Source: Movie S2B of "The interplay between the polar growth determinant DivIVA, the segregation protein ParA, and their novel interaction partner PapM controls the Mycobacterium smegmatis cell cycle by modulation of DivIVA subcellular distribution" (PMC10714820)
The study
The authors look at how the chromosome segregation protein ParA and a newly identified partner, PapM, relate to DivIVA (Wag31), an essential protein that governs cell extension in these rod-shaped bacteria. They use protein interaction tests, deletion mutants and live microscopy.

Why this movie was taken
It is one of a set of three time-lapses of mCherry-DivIVA, in a wild-type control, a parA deletion strain and a papM deletion strain. This file is captioned as the parA strain, so the cells should lack ParA. They make mCherry-DivIVA in addition to their normal DivIVA. Red is mCherry-DivIVA; grey is the transmitted-light (DIC) image. Single panel. Cells grow in liquid 7H9 medium in a microfluidic chamber at 37 °C, under a 100x objective, with images every 10 min. The printed clock runs from 0 to 310 min. No scale bar is visible in the frames supplied.

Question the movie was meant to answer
Where is mCherry-DivIVA in cells without ParA, and does its distribution change over time as the cells grow and divide?

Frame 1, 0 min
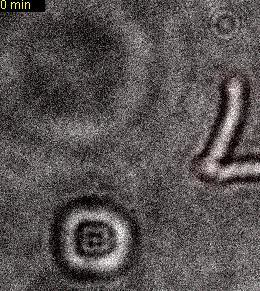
Mycobacterium smegmatis builds new wall at its cell tips rather than along its sides. DivIVA (Wag31) assembles on the curved membrane of the poles and organizes the peptidoglycan and mycomembrane synthesis that extends them. In other work, the old pole carries more DivIVA and grows faster, while the pole newly made by division takes time to mature. DivIVA also gathers at the septum late in the cycle, so each daughter inherits some at its new pole. ParA binds DivIVA and helps move the ParB-bound chromosome origins toward the poles, linking segregation to tip growth. These cells should lack ParA, so the movie tests whether DivIVA still finds and holds its sites without it; with no DNA marker, segregation itself stays hidden.

At the start, two rod-shaped arms meet at a sharp angle, one running out of view. They are probably sister cells still touching at their new poles after the abrupt, V-shaped snapping typical of mycobacterial division, although a single frame cannot prove they have separated. mCherry-DivIVA is barely above background, with a faint tint around the free tip and the junction. That fits polar placement, but is too weak to compare poles or exclude DivIVA elsewhere.

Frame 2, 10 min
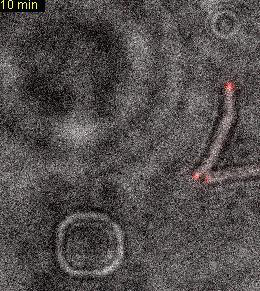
Without ParA, these cells still concentrate DivIVA at their ends: mCherry-DivIVA now marks the free tip of the upright cell and forms two separate spots at the junction, one at the end of each arm. The paired spots strengthen the earlier reading of two sisters touching at new poles, each having inherited part of the septal DivIVA, though they cannot prove the wall is fully split. The free tip, probably the old pole, carries the largest and brightest spot, fitting the old-pole bias known from wild-type cells.

The spots probably did not assemble within these 10 min, because the whole field came into sharper focus, so the earlier weak signal was largely blur. DivIVA likely finds poles by binding strongly curved membrane and self-assembling, which would not require ParA. The faint signal along the cell bodies could be unassembled DivIVA or autofluorescence. Growth cannot be judged across this focus change.

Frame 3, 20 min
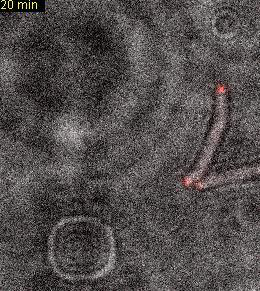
Without ParA, DivIVA stays docked at the same three poles. mCherry-DivIVA still marks the upright cell's free tip most strongly, with a separate spot at each cell's end in the junction. Now that two well-focused frames agree, this pattern looks like stable anchoring, as expected if self-assembled DivIVA holds to curved membrane without ParA. The slightly broader spots at the junction are within the noise, so they don't show new poles gaining DivIVA.

The pair shifted together with the large ring nearby, so this is mostly drift of the field and not bacterial movement. The upright cell measures perhaps 3% longer from tip to junction, about what slow tip growth could add in 10 min, but too little to separate from error. Neither cell shows a mid-cell DivIVA band in the visible portion, consistent with recently divided cells that have not yet begun a new septum.

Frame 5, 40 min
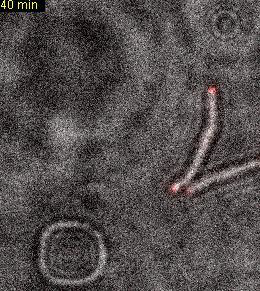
The upright cell is now measurably elongating, so the growth that was too small to call earlier looks real: the distance between its two DivIVA spots has risen by about 8% in 20 min, increasing at both 10-min steps. Its DivIVA stayed at the ends throughout, as expected if the scaffold rides the advancing tip, being re-anchored as new wall is laid down behind it, and it does so here without ParA. Relative to the large ring, both ends moved outward by similar amounts, but the cell could be sliding as well as growing, so this cannot say which pole extends faster.

The V between the cells has narrowed slightly as the second cell swung toward its neighbour. Sisters still attached at a flexible joint might pivot this way as they grow, though flow could also do it.

The cells' sharper, brighter bodies and paler spots come with a focus change, so they don't indicate lost DivIVA. Still no mid-cell band marks a new septum.

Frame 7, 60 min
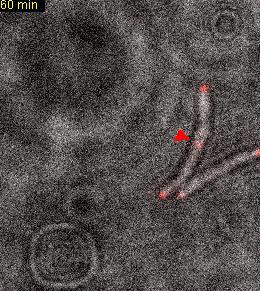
Without ParA, the upright cell now recruits DivIVA to a new site near its middle while keeping it at both poles. mCherry-DivIVA was only a faint haze there at 50 min, but by 60 min it forms a compact spot, flagged by the authors' arrowhead, about halfway between the poles. The site persists in both frames, so this is probably a forming septum: in other work DivIVA arrives late, once inward-growing membrane offers the curvature it binds. No constriction or membrane marker confirms that here.

Elongation continues meanwhile, with pole-to-pole distance up roughly 10% in 20 min, so starting this site hasn't stopped growth.

At the junction, the two polar spots have moved steadily apart and the tips now project past where the bodies touch. That weakens my idea of a flexible joint at the tips and favours separated sisters. The second cell also shows DivIVA at the edge of view, but it could be a far pole or mid-cell site.

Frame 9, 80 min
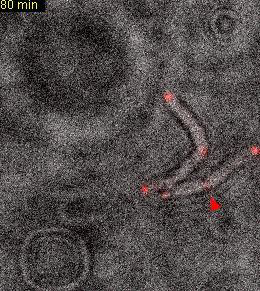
Both cells now hold DivIVA at two ends and an internal site without ParA, and the upright cell may have begun splitting at its internal site. It kept its shape until 70 min, then folded by 80 min from about 150° to near a right angle, with mCherry-DivIVA at the bend. In other work, mycobacterial daughters snap into a V when the septal wall cracks under turgor stress, far faster than this sampling. But the arm is curved, DivIVA remains one spot and the neighbour also bends, so flow or crowding could have folded an intact cell at a weak point.

The second cell shows a fainter internal spot by 80 min, absent at 70, nearer its junction pole. It trails its sister by about 20–30 min, so the two are probably out of step in their division cycles. Its edge spot now looks like a far pole, settling that doubt.

The upright cell's DivIVA-to-DivIVA path lengthened by more than 10%, so growth probably continues, though bending and focus limit the measurement.

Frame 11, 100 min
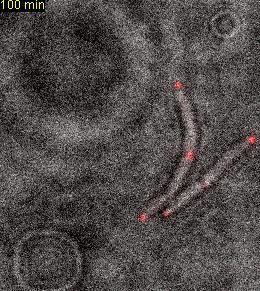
The upright cell has sprung back from its fold, so it is probably still one continuous rod and not a freshly snapped pair of daughters. The bend at its internal DivIVA site opened from about 90° to roughly 130° by 90 min, and by 100 min the cell forms a smooth arc through a single spot. My earlier suggestion of splitting now looks unlikely. Flow or contact probably bent the cell, and an intact wall under turgor would recoil this way. The neighbour also straightened, which fits a shared mechanical cause, though a completed but still closed septum can't be excluded.

Both cells lengthened by about 11%, in two similar 10-min steps. In the upright cell, the internal site stayed near the middle as both halves lengthened similarly, consistent with extension at both poles. DivIVA remains at all four poles and both internal sites without ParA. The second cell's internal spot persists but hasn't clearly strengthened, so its septal recruitment still appears to lag.

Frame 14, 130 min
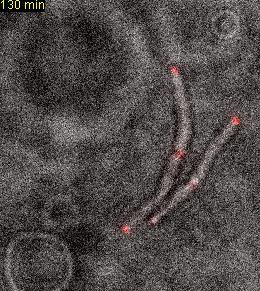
Both cells keep elongating at a steady pace without ParA, while their internal DivIVA sites stay in place. The DivIVA-to-DivIVA path grew about 18% in the upright cell and 15% in its neighbour, spread over all three 10-min steps. Within each cell, the two segments lengthened by similar fractions, which strengthens the case for extension at both poles. Growth at one pole alone would have lengthened only the segment beside it and shifted the internal site off its relative position.

The upright cell's internal spot is irregular at 130 min. DivIVA may be starting to resolve onto two new poles, but two separate spots aren't visible and noise could produce this shape. The cell is still continuous and has straightened a little further.

The neighbour swings toward its sister and develops a gentle bend at its own internal site, perhaps a mechanically weaker septal zone, though the fold that reversed earlier warns against calling this division. Its junction-pole spot dims while its far pole stays bright. That pole may be tilting out of focus, so DivIVA loss isn't established; its segment still lengthened.

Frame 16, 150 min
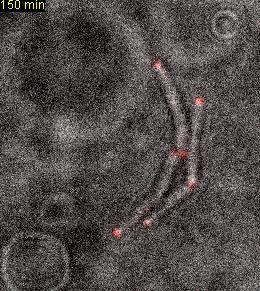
The upright cell is probably dividing now, with each daughter keeping DivIVA at its new pole without ParA. At 140 min its internal site was still one compact spot, marked by the authors' arrowhead. By 150 min mCherry-DivIVA forms two adjoining spots, and the two halves no longer line up: each ends at its own spot, slightly side-stepped past the other. Splitting of the septal scaffold between two new poles explains this better than a bend in an intact rod, though residual wall may still join them. The split comes about 90 min after DivIVA appeared at this site.

The neighbour bends steadily at its internal DivIVA site, from about 165° to 135°, but keeps a single spot, so it still seems to lag. Its junction pole shows DivIVA clearly again, weakening any idea of loss there. Its far and junction segments grew by similar fractions, about 10% and 8%, so neither half is clearly outgrowing the other and the internal site keeps its relative position.

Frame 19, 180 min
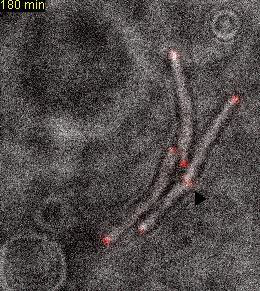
The upright cell has now separated into two daughters, each with DivIVA at both ends without ParA. The two adjoining septal spots moved apart throughout the interval, and the new poles now lie side by side, which is hard to explain if an intact wall still held them in line. The upper daughter's new-pole spot is brighter than its sister's in each frame since 160 min, perhaps from unequal sharing of the septal scaffold, though tilt could contribute. Growth continues through separation: the daughters are roughly 17% and 12% longer, but sliding prevents assigning that growth to particular poles.

The neighbour sprang from about 135° to nearly 160° within 10 min, then straightened a little more, so its earlier bend was reversible and not division. Its internal DivIVA, now arrowed, is broad but not clearly split, so it still lags. Its two segments each grew about 13–14%, so both halves still extend in step.

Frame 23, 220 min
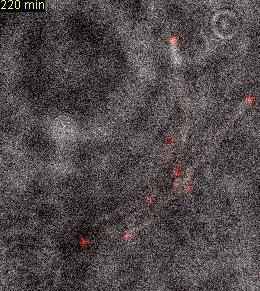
Without ParA, the lower daughter has begun a new round of internal DivIVA recruitment only about 50 min after its birth site began to split. mCherry-DivIVA shows no clear mid-cell spot at 190 min, then collects where the authors' arrowhead points at 200 min and persists to 220, slightly nearer the new pole. This is probably the next septum, although no constriction is visible. Its sister has no comparable spot, so the daughters seem out of step.

The neighbour is probably dividing at last: a second, fainter DivIVA spot emerges beside the first at 200–210 min, close to the upper daughter's new pole, and stands clear of it by 220, as if each half is taking a new pole. That comes about 120–140 min after recruitment, against 90 in its sister. The blurred cell bodies at 220 prevent confirming wall separation.

The two daughters lengthened by roughly 20–25% and the neighbour by about 14%, while DivIVA stayed at their poles. Growth and polar anchoring therefore continue through both stages.

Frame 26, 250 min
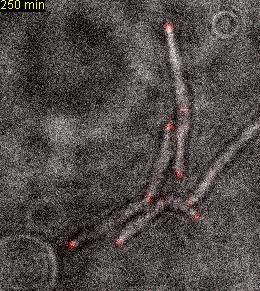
The neighbour has now very probably separated into two daughters, each keeping DivIVA at its new pole without ParA. From 230 min its two new poles sit side by side rather than end to end, and by 250, with bodies in better focus, one daughter's tip hooks past the other's end. The hook suggests a growing tip deflected around its sister. The other daughter curves and carries its far pole out of view, so its length can no longer be followed.

The upper daughter has started its own internal site: mCherry-DivIVA is a faint hint at 230 min but persists at 240 and 250, nearer the new pole. It trails its sister by about 30–40 min, confirming they are out of step, perhaps because the two daughters differ in size or growth.

The lower daughter's internal spot remains single while the segments on either side lengthen by roughly 15–20%, again consistent with growth at both poles. The upper daughter gains about 12%. Polar DivIVA persists at every pole still in view.

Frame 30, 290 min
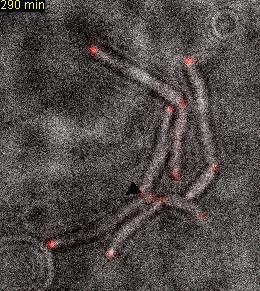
Without ParA, the lower daughter is probably dividing again: its internal mCherry-DivIVA is elongated at 270 min, shows two spots from 280 and by 290, at the arrowhead, has them further apart with the halves side-stepped. That is about 80 min after recruitment, close to its mother's 90. Its sister folds at its own internal site between 270 and 280 min, from nearly straight to about 115°, and stays folded at 290. DivIVA remains one spot there, only about 50 min after appearing, so I favour flow bending a weak septal zone, as in the earlier reversible fold, although V-snapping is possible.

The neighbour's curved daughter swings back fully into view with a bright far pole and, from 260 min, an internal site much nearer its new pole, where it also bends. That new pole loses its visible DivIVA: its spot fades between 260 and 280 min and stays near background, although the cell's end is sharp and nearby spots remain bright. Defocus therefore explains it poorly; the scaffold may have dispersed or shrunk below detection. Its hooked sister also shows a clear internal spot from 260, so all four cells have now recruited DivIVA internally. The upright cell's daughters lengthened by almost 20%, continuing growth throughout.

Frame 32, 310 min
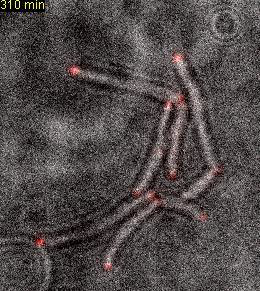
Without ParA, the lower daughter has now very probably separated, and DivIVA is shared between both new poles. The two spots at its division site move about a third farther apart over 20 min, while the halves end side by side. The upper half shows a faint mCherry-DivIVA spot near its middle at 310 min, perhaps its next site, but in one frame only.

The upper daughter's fold tightens from about 115° to 100° and has now lasted 30 min without recoiling. Its DivIVA is still one compact spot, so no split onto two new poles is visible. Persistence and tightening make V-snapping likelier than I allowed, because a wild-type cell in this set also folds at its DivIVA site and keeps closing as it divides, although flow remains possible. The neighbour's curved daughter also bends further, from about 130° to 115°, but keeps one internal spot, and its new pole still shows almost no DivIVA.

Most segments lengthened by 5–10%. DivIVA thus mostly keeps its polar and septal placement through growth and repeated division without ParA, with that one faded new pole as the exception.

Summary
In mycobacteria, DivIVA scaffolds wall synthesis at the poles, and division turns septal DivIVA into new-pole DivIVA. Here that cycle runs in cells reported to lack ParA. Once focus improved at 10 min, mCherry-DivIVA marked the upright cell's free tip and two poles at the junction, probably those of sister cells. The upright cell recruited internal DivIVA at about 50–60 min and its neighbour by 80, while both elongated. The upright cell's spot split at 150 min and its daughters separated by 180; the neighbour's spot split at 200–220, with separation very probable by 250. All four daughters then gained internal sites, clear from 200, 240 and (two cells) 260 min, and the lower daughter's split from about 280, with division very probable by 300–310. Along the upright cell's lineage, summed DivIVA-to-DivIVA length rose almost fourfold from 40 to 310 min, doubling about every 2–2.5 h. Wall closure and chromosome segregation were not visible.

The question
Without ParA, mCherry-DivIVA is concentrated at the poles, usually brightest at older ones, and at an internal site that is probably the septum. Its distribution changes with the cell cycle: poles only (10–40 min), poles plus an internal spot (60–140), then two new-pole spots (150–180), with the pattern repeating in daughters (200–310). The wild-type control movie shows the same order of sites, so ParA isn't required for this basic placement. Timing may differ: the authors' arrowheads for internal DivIVA appearing and for the later division stage are 80–100 min apart here (three sites), against about 20–70 min in the wild type (six sites), as if DivIVA stays longer at the septum without ParA. The cells are few and the arrowheads are the authors' judgement, so this is suggestive only. Changing focus and unknown display scaling limit brightness comparisons, and normal DivIVA, also present, is unlabelled.

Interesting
First, all four daughters place their internal site nearer the new pole, but three only mildly (about 40–45% of the way from it), within the central zone where most M. smegmatis septal spots lie in other work (PMC3438161). The neighbour's curved daughter is the outlier, roughly 27:73 at 310 min. Faster old-pole growth or misplaced nucleoids could cause this; parA deletion leaves about 30% of cells without a nucleoid in other work (PMC9298525). The position is fairly certain, its cause and link to ParA are not. Septum and DNA markers, compared with wild type and a complemented strain, would test it.

Second, that same daughter's new pole carried DivIVA from 220 to 260 min, then faded to near background by 280 and stayed so, although its tip was sharply focused and nearby spots remained bright. Loss or dispersal of a small scaffold is likelier than tilt. Confidence is moderate, in one cell; z-stacks and pole-growth labelling would test it.

Third, cells fold at DivIVA-marked sites. The early folds recoiled, but the upper daughter's persisted and tightened from 280 to 310 min, like a wild-type cell in the control movie that kept closing as it divided. These sites may be mechanically weak before division. Confidence is moderate for weakness and low to moderate for V-snapping; faster imaging with membrane dye and controlled flow could separate them.

